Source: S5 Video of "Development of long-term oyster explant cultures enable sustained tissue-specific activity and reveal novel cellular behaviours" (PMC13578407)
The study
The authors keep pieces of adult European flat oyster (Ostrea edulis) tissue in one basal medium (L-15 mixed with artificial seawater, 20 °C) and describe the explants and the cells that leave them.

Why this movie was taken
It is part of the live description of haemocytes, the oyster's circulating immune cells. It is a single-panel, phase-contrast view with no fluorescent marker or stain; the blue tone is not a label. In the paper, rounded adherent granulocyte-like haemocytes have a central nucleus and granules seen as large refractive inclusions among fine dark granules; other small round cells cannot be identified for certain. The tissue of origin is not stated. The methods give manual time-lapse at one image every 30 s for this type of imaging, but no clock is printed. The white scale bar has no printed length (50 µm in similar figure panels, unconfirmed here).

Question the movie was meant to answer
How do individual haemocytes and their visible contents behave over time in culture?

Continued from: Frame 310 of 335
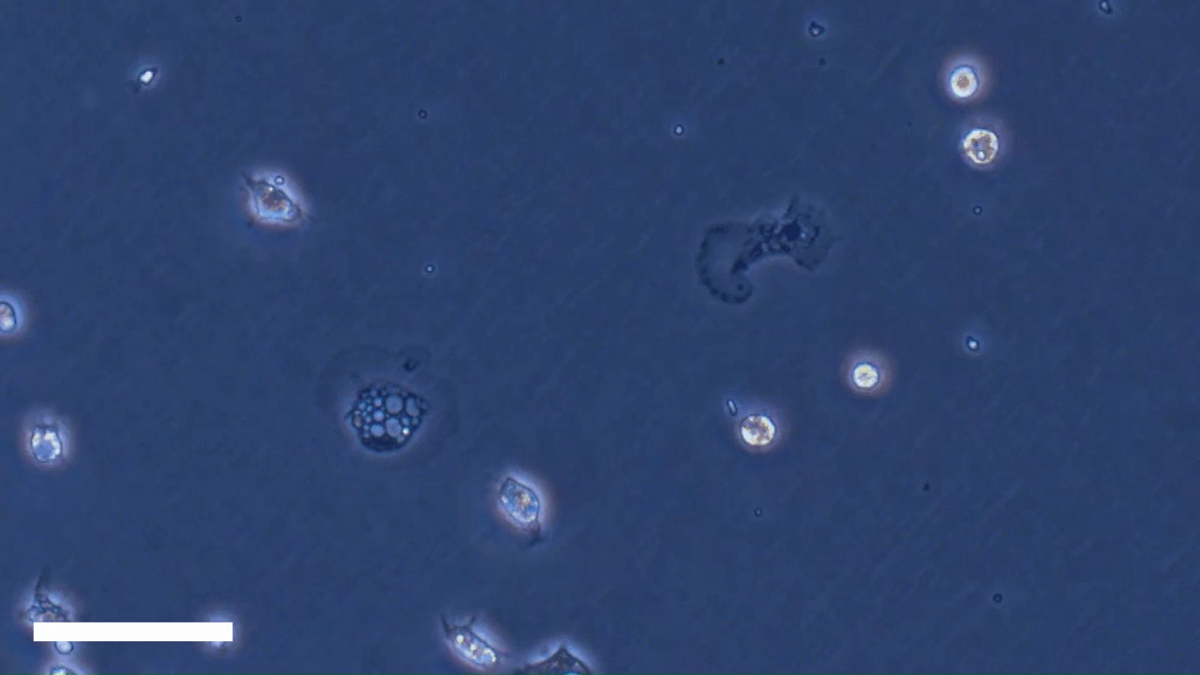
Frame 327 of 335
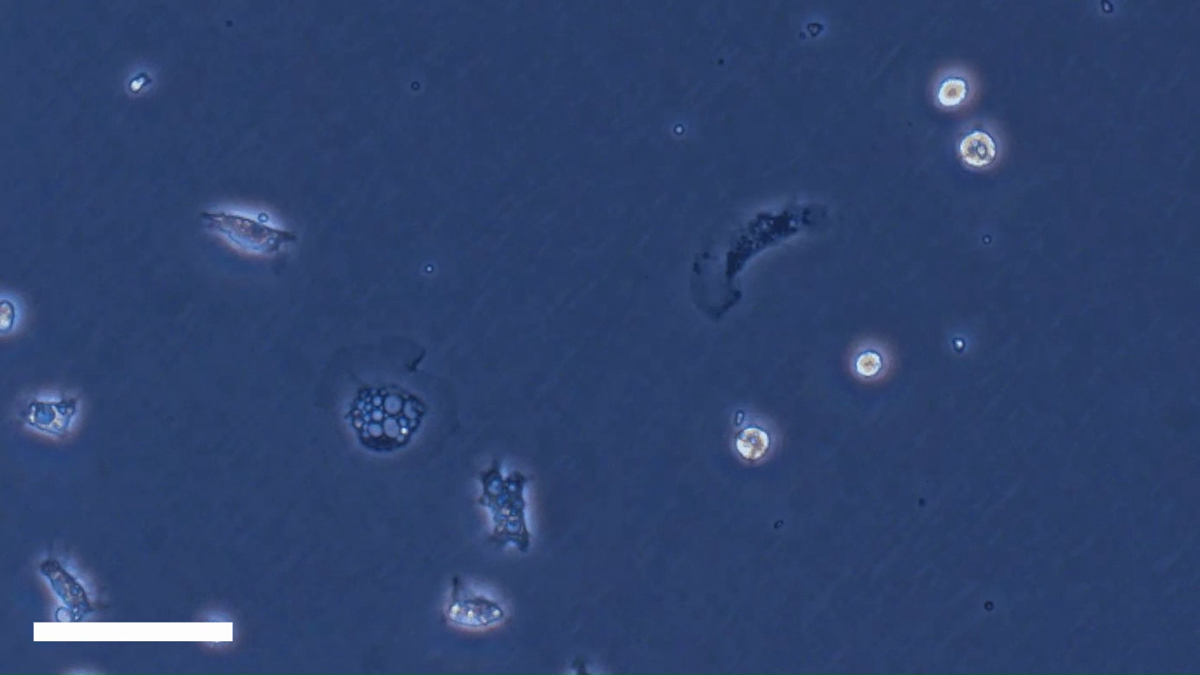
The vacuolated haemocyte fails to complete its latest gulp: the nearly closed fold opens into a wider, faint cup, splits into two dark ends, and flattens to a short dark streak at the lamellar edge. In mouse macrophages some ruffles likewise recede, and without PI3-kinase activity even ring-like ones fail to seal [PMC8355319], so a ring-like fold alone does not predict uptake. In the cluster, the vacuole dented by the previous gulp keeps its crescent shape.

The granular neighbour loses its trailing tail and flattens from a refractile body into a spiky block. Several clear round compartments now show inside it, probably because it is thinner rather than because new vacuoles formed. A left-edge cell likewise spreads and reveals a large round body, either vacuole or nucleus.

The flattest cell unhooks its lobe, then collapses its opposite fan. Its granules crowd into a dark arc along a smooth concave edge, probably again under actomyosin tension.

The angular cell crawls almost out of view while the granular cell beside it withdraws, so another near-contact builds no clump. The upper-edge cell stretches into a spindle and moves side-on, its particle still following behind, as tethering predicts.

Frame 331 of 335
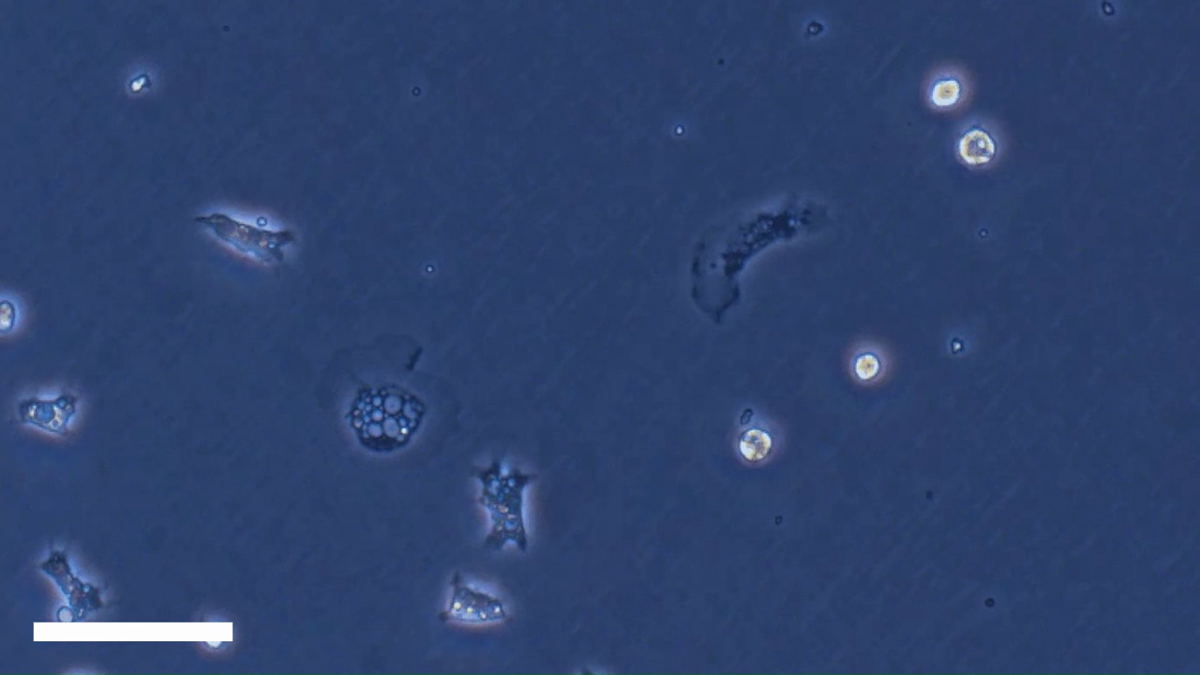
The flattest haemocyte re-spreads the lobe nearest the vacuolated cell. Its thick, dark inner corner thins into a more continuous sheet ending in a sharpened point, probably as actin fills the margin between remaining adhesions. The granular arc loosens slightly, with clearer gaps between granules and one dark granule now visible in the lobe, but the body barely advances and the concave edge holds, as expected if actomyosin tension persists there.

Several granular cells flatten without losing contents. The neighbour sharpens its corners around a narrower waist, its clear compartments still visible; the cell below it fills in beside its thin horn to become a wedge with bright inclusions. The left-edge cell becomes more angular and keeps its large round body.

The upper-edge cell extends one pointed end while its particle stays outside, adding no evidence of uptake. The vacuolated cell's fold straightens into a bar of about the same length and its vacuole pattern is unchanged, so that gulp remains unfinished. The angular cell is now nearly out of view.

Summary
Oyster haemocytes in culture repeatedly spread, pull in and crawl, probably through actin protrusion opposed by actomyosin tension and adhesion release, and one vacuolated cell repeatedly brings ring-like compartments in from its edge. Times are movie frames. The file holds 78 separate images; if they are 30 s apart it covers about 39 minutes, but no clock confirms this.

From frames 1 to 19 the cells proved alive, and granular cells then cycled between refractile, compact shapes and flat, dark ones. The angular cell and its neighbour met by frame 31, parted by 61, met again by 91 and separated by 130, and nearly touched around 156; no stable clump formed. The central granular cell polarised by frame 109, crawled, paused, and had almost left view by 166. The flattest cell kept rebuilding its lobes and concave edge through 331, with a net shift of about half the scale bar.

The vacuolated cell stayed anchored. At both places the authors' arrows mark, a lamellar fold gave rise to a ring that moved to the vacuoles: a small one free of its fold by 83, at the cluster by 109 and packed in by 121; a larger one closed by 173, at the cluster by 199 and packed in by 241. A third loop formed at 276 and reached the cluster by 293. Other folds broke up or reopened (237, 310–327).

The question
The movie answers partly. It clearly shows haemocytes cycling individually and reversibly through shapes, on separate schedules, with motility differing between cells (frames 19–166 and 271–331). In granular cells the contents mostly travel with the cell: inclusions persist through crawling (109–130), and those obscured when a cell thickened at 293 are clear again by 310.

In the vacuolated cell the contents change. Compartments arrive from the edge, dent a neighbouring vacuole (211–237 and 301–331), and one shrinks by about 40% in visible area (250–271) and then becomes lobed. Most large vacuoles remain recognisable throughout, and no new compartment is seen to fuse with one.

The movie does not identify the contents, show release or digestion, or prove that the rings enclosed medium rather than a particle. Cell types, true speeds and effects of tissue origin also remain unresolved.

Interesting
1. Rings formed at the lamellar edge and moved inward three times (83–121, 173–241, 276–310), whereas another ring-like fold reopened (310–327). Repeated macropinocytosis feeding the vacuoles is the best reading. I am fairly confident of inward-moving closed compartments and moderately confident that they carry medium. Large fluorescent dextran, a membrane dye and actin or PI3-kinase inhibitors, with faster imaging, would test it. Following dextran brightness would show whether the later shrinkage is water loss, as in mouse macrophages [PMC9203271].

2. Granular cells touched repeatedly without clumping (31–130). Contact might trigger retreat, as in colliding fly haemocytes [PMC4398973]; hyalinocytes, thought to play the central role in bivalve aggregation [PMC9024128], may be needed; or the medium might lack haemolymph adhesion factors. The lack of clumping here is clear; the cause is a guess. Comparing turning after contact with turning in isolated cells, mixing sorted cell types, and adding cell-free haemolymph would separate these ideas.

3. The upper-edge cell travelled with a particle outside its body (271–331), suggesting surface capture that can persist without ingestion. I am fairly confident of the association, less so of adhesion. Beads or microbes carrying a pH-sensitive dye, followed in three dimensions, could distinguish tethering, delayed engulfment and passive dragging.

